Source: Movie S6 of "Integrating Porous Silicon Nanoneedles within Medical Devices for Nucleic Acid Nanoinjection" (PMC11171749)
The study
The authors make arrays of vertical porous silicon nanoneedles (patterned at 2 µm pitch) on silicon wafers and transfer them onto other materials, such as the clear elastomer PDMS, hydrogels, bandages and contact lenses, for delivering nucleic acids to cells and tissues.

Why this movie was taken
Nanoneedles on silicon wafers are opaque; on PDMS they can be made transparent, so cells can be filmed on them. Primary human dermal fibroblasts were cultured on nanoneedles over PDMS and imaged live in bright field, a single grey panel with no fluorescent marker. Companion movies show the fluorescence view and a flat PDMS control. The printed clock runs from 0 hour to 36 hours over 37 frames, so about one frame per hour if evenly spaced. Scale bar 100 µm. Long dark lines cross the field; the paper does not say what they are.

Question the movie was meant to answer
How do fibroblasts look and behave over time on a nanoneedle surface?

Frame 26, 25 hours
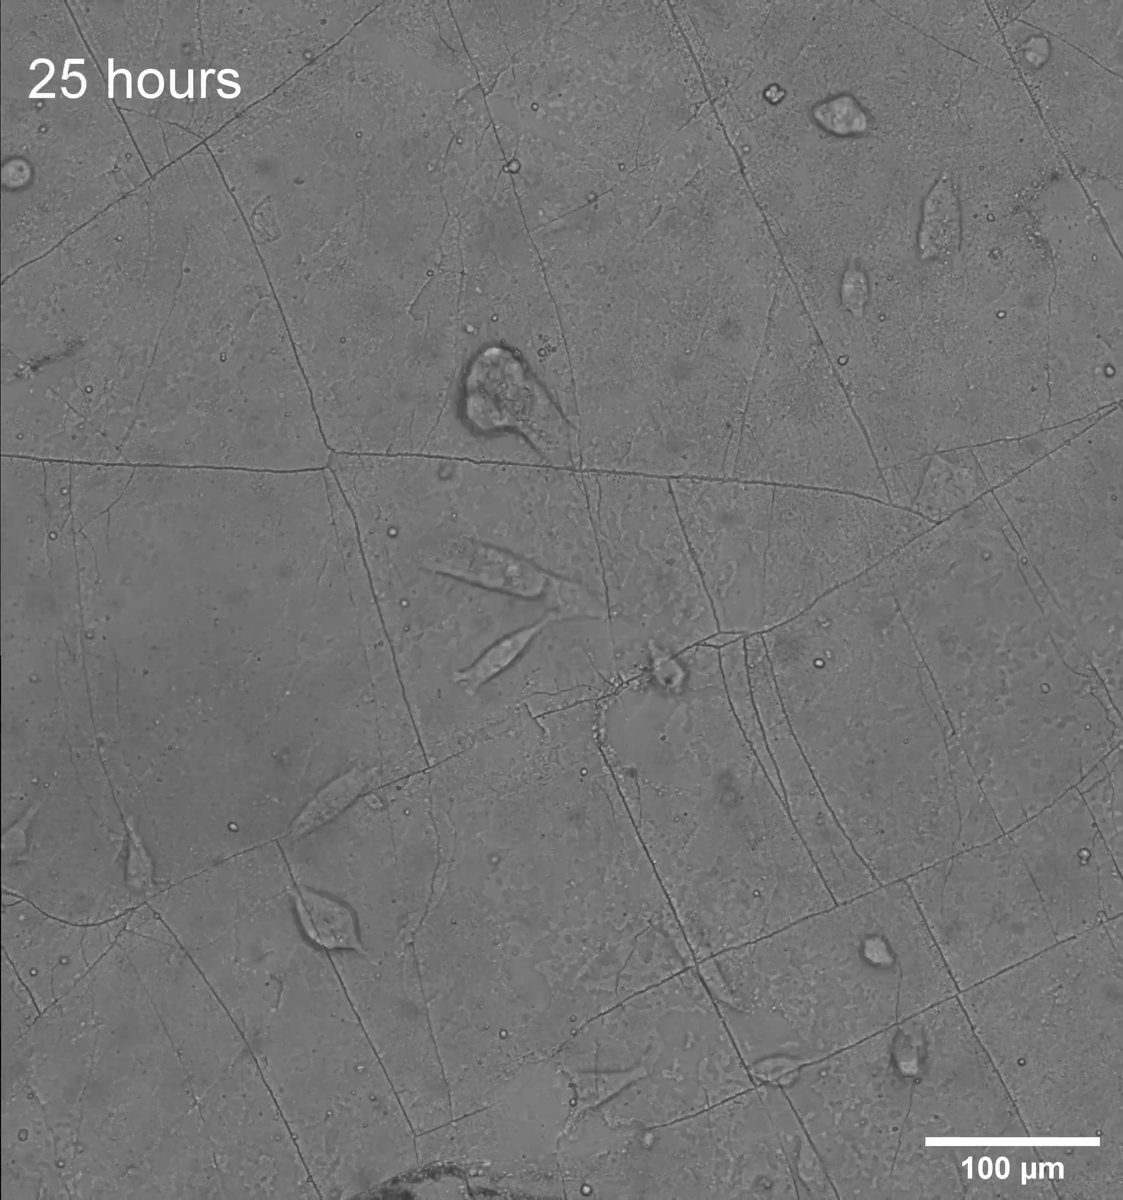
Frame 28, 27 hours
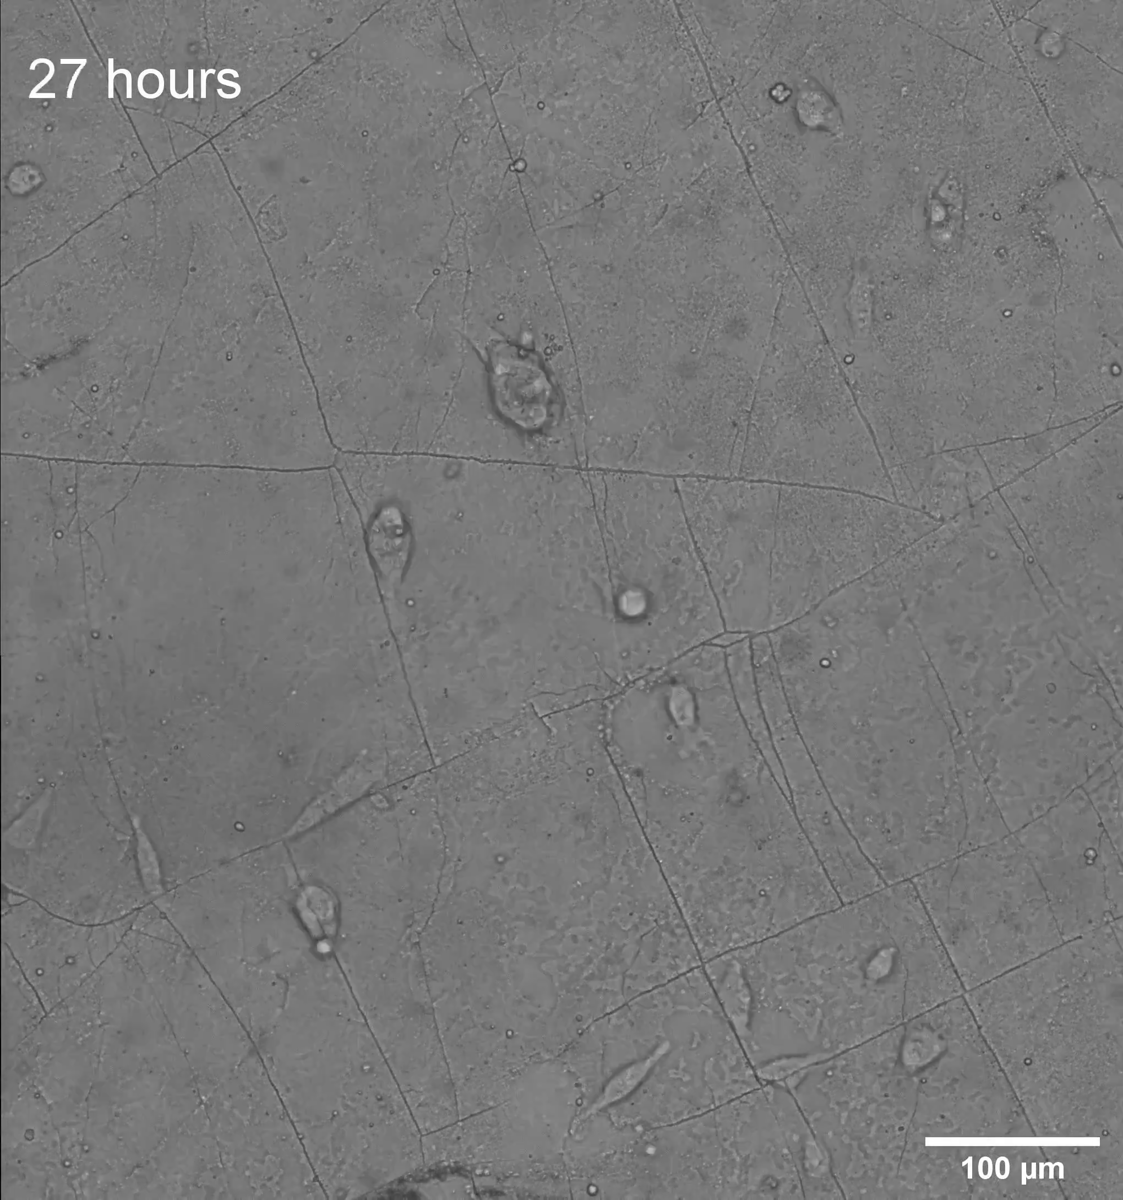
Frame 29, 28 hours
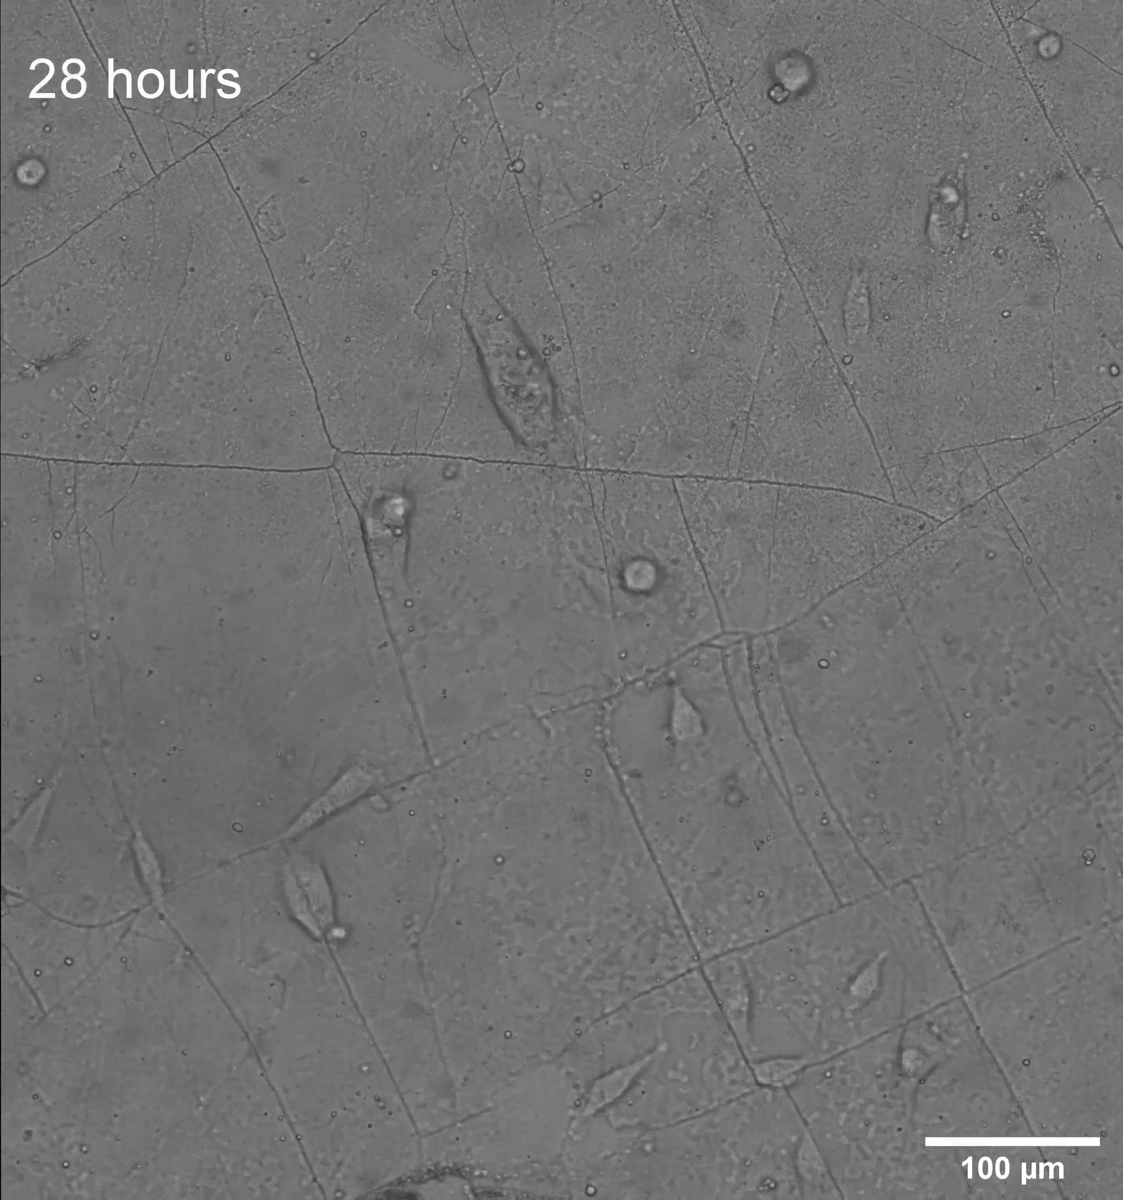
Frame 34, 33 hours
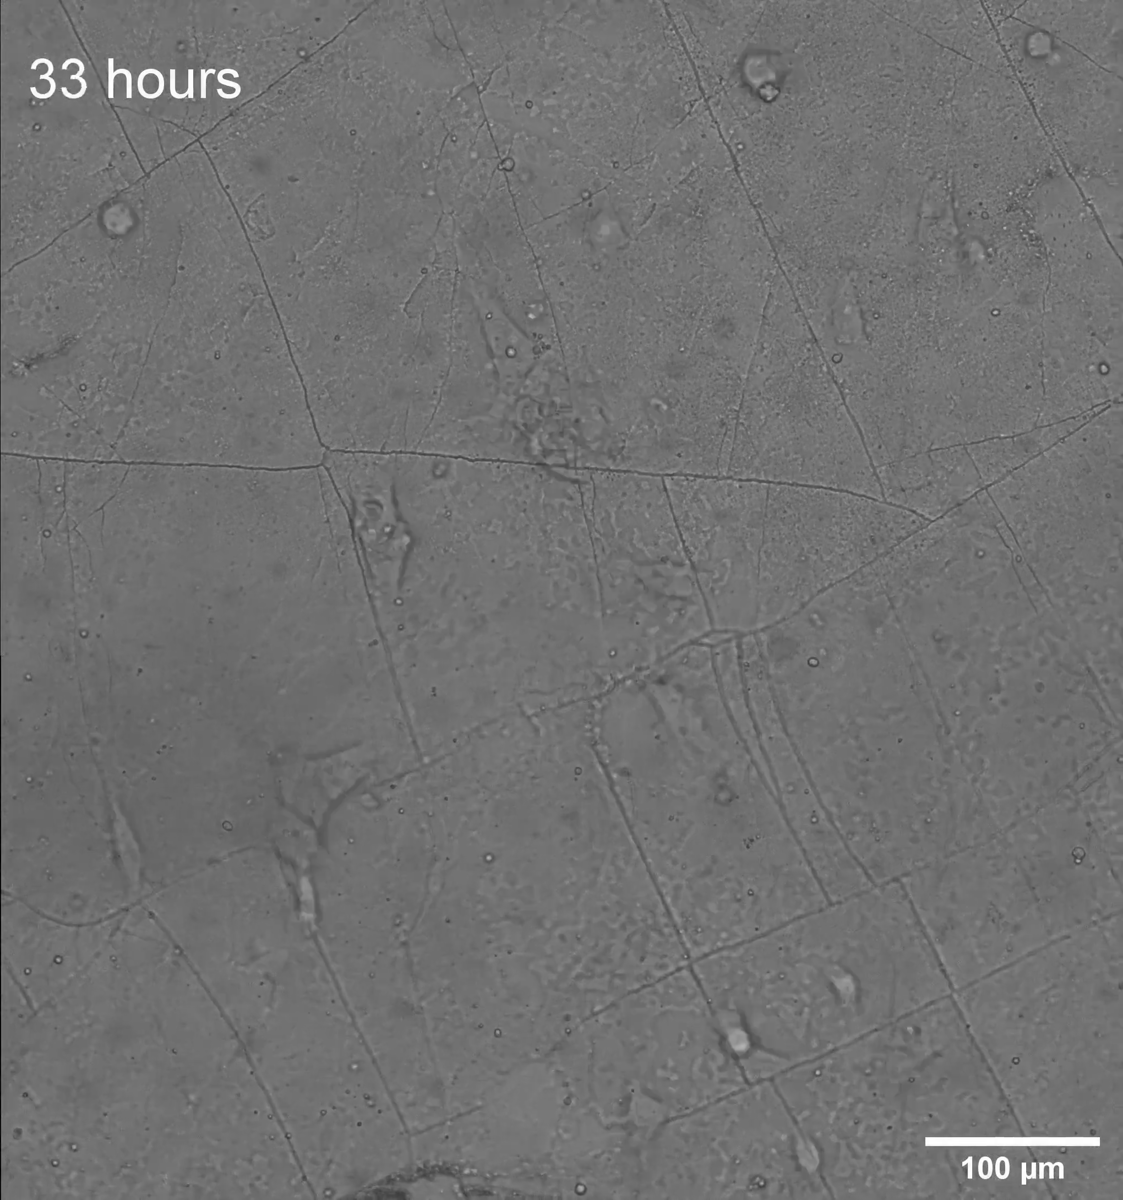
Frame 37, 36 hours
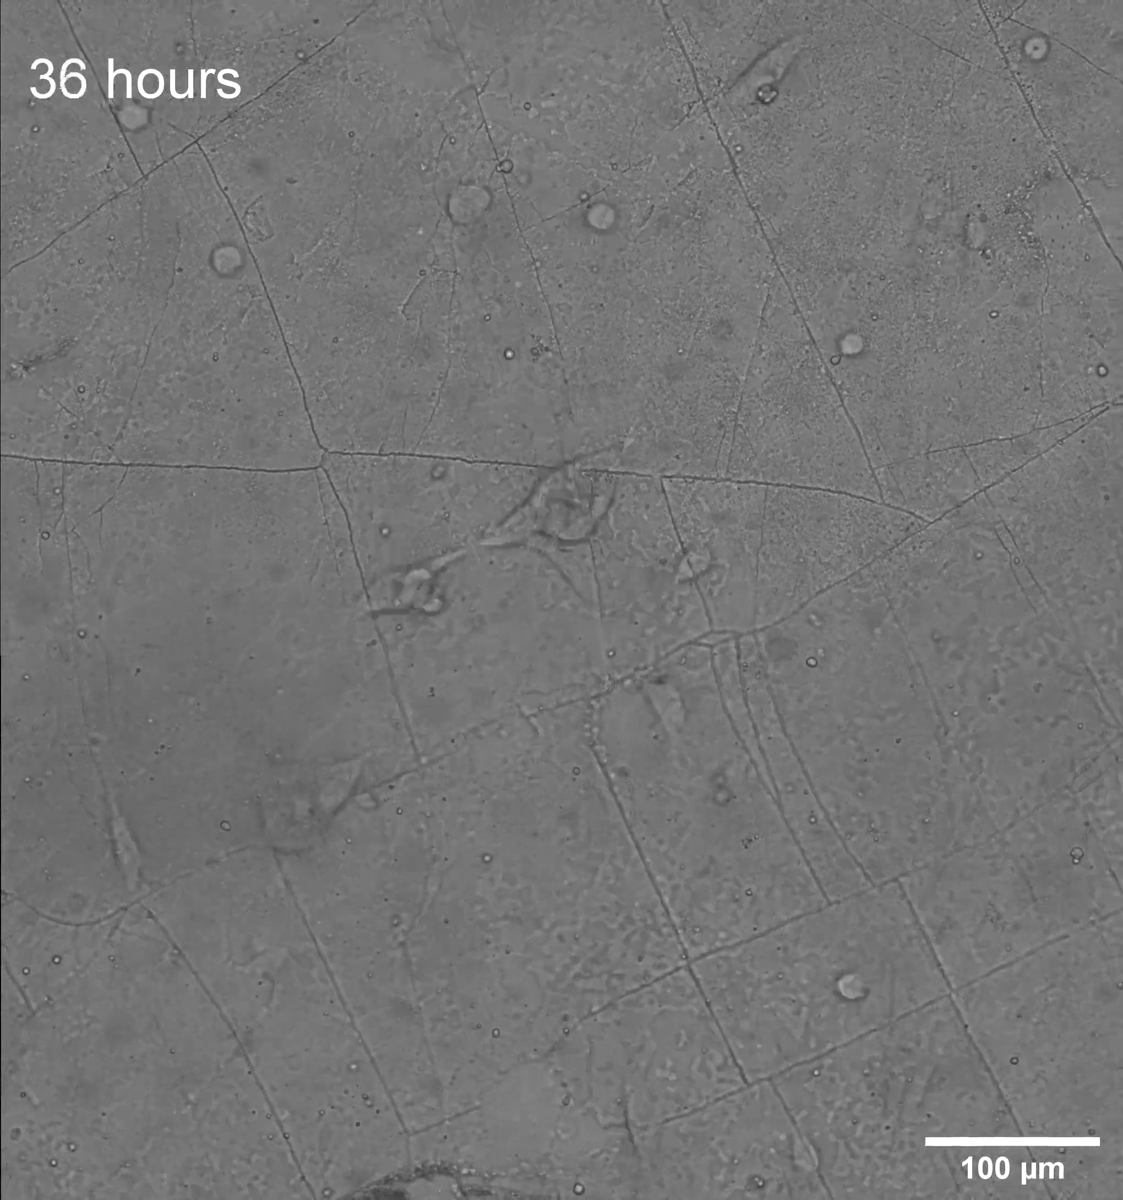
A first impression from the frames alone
Two cell bodies move together by nearly the same vector while staying about 105 µm apart, then appear joined by a strand. Seen: between 34 and 36 hours both bodies shift about 40-45 µm down and slightly right. Their separation, judged by eye from the contact sheets, stays near 105 µm, while the substrate lines and the nearby former partner barely move. A taut strand joins the bodies at 36 hours. Known: a contracting strand between two free bodies should pull them together. Inference: they may already have been linked by a thin process invisible in bright field, with both lower sides pulled or both upper anchors failing through the link. That would be supracellular coupling over about 100 µm. The notes proposed tension through the strand but did not note the parallel movement. The 35-hour frame was not in the sheets I reviewed.

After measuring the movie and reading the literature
Spreading cell clump shrinks as neighbour shifts sideways
In one event in one field, a spread-out clump of skin cells shrank lopsidedly in the last hour of the film while a small neighbouring cell moved about 45 micrometres in nearly the same direction; both moved across, not along, the thin strand then seen between them, and the cause could not be tested.

No test here can show cause: this is one pair in one field, and the whole event lies between two hourly frames. The order of movement, the moment the strand formed and any force are untested.

The movement itself is real. The substrate moved less than 1 µm, and the fluorescence film of the same field shows the same bodies. The small body moved 3-11 µm in each of eight intervals, then 46 µm between 35 and 36 h. In that hour the cluster's centroid moved about 43 µm in a similar direction (cosine about 0.94).

Fluorescence changes the picture. The cluster had spread into a star, much of it hardly visible in bright field. Its left arm grew toward the small cell, leaving 11-25 µm edge to edge at 34 and 35 h, although centroids were 104-117 µm apart. In the last hour segmented area fell 43-58% depending on method, the top and left tips withdrew and the bottom of the mask stayed, though that bottom may be a separate dim cell. The shift is mostly lopsided retraction, and centroid distance also fell by 12-15 µm.

Pulling along the strand does not explain it. The small body went 44 µm across the joining line and 3 along it; the cluster went 41 across and 12 away. The strand is seen only at 36 h and has no detectable GFP in its middle, but smeared frames cannot exclude an earlier one.

What displaced the small cell is undecided. Contact drag fits the arm tip's direction, but the gap was still open at 35 h and the motion was not toward the cluster. Independent movement fits an earlier jump of about 78 µm by what looks like the same body. A last-hour disturbance is supported by the lowest median length change of 36 intervals, but only 2 of 12 objects shortened strongly, dimming exaggerates it and flat PDMS showed no median change. Parallel fast steps occurred in 3 of 7 near pairs including this one, against 7 of 48 distant pairs, too few to decide.

Figure 5g prints this cluster at 34 and 36 h with a strand at the crop's edge; the text passages read do not discuss it. Supplementary Figures S25 and S26 were not viewed. The nearest paper opened, PMC4398973, already describes abrupt recoil after lamellar contact. What remains is a neighbour's similar sideways shift, seen once. Interest is low.

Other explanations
For the small cell's shift (with contact drag 30%, unresolved about 10%):
1. Independent move, about 35%. For: what looks like the same body jumped about 78 µm at 26-27 h with no strand to the cluster (identity inferred across an hour); at 36 h it has its own process to the steep line. Against: steps of 40 µm or more are rare, 10 of 530 here including both bodies of this event (40 of 535 on flat), and two coincided.
2. Field-wide disturbance in the last hour, about 20%. For: median change in length (ln -0.13) and peak (ln -0.34) are the lowest of 36 intervals; a spindle went from 63 to 38 µm; three other cells look rounder in bright field. Against: strong shortening in only 2 of 12 tracked objects, one of them the cluster, a fraction not among the five highest intervals; median area change (ln -0.09) is second lowest, not lowest; 7 of the 10 other tracked objects moved under 4 µm; dimming itself shortens thresholded lengths; flat PDMS median -0.01, though two cells rounded there. Same run is not stated.
3. First reader's coupling through a 100 µm strand, about 5%. For: line at 36 h, similar vectors. Against: motion about 90 degrees to it; tension along it cannot move both bodies sideways the same way; gap was 11-25 µm, not 105; no strand seen before. A dim or smeared earlier strand is not excluded.
Artefacts, judged separately: drift or flow, under 3% (substrate under 1 µm; one round body moved 2 µm, though another moved 38 µm right, not down). Codec, under 5% for the movement because fluorescence confirms it; it does block any claim on when the strand formed.

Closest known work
Nearest opened: PMC4398973, fly blood cells on collision couple lamellae, build tension and recoil suddenly; it cites sudden lamellar recoil in chick heart fibroblasts (Abercrombie and Heaysman 1953). Same: close approach of lamellae, then abrupt retraction. Differs: seconds to minutes, tension tested by laser, cells go apart. Left as new: only the similar sideways shift of a neighbour, one event with untested cause.
PMC5988567 (opened): neural crest contacts carry tension and thin before separation. Differs: axial separation.
PMC6414652 (opened): mesenchymal cells jump by matrix recoil after adhesion failure. Differs: deformable fibres, single cells.
PMC9551289 (opened): nanotubes between kidney cells are stretched by cell dislodgement. Differs: no shared displacement in passages read.
PMC5455910 (opened): nanotubes on micropillars between stem cells, fixed samples.
PMC4282547 (opened): fibroblasts on nanowires have low motility; no coupled movement in passages read.
PMC6173117 (opened): review of forces at epithelial contacts, general only.
PMC10881163 (abstract only): fibroblasts show abrupt trailing-edge retraction.
All opened papers were read as keyword passages.

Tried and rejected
Run: drift, too small to explain the shift. Rigid parallel translation, rejected. A 105 µm link beforehand, not needed. Axial strand tension, rejected by direction, and the same direction test weakens contact drag too. GFP continuity of the strand, none at x 452-481, but a thin dim process could fall below detection. Field-wide contraction, mixed result and confounded by dimming. Pair-motion null, 3 of 7 near pairs, not decisive; automatic identities may swap.
Could not be run: order of the two movements within the hour, time of strand formation, strand cutting, force, membrane continuity. Not done: search of S8/S9 for strand-joined pairs; viewing Figures S25 and S26.

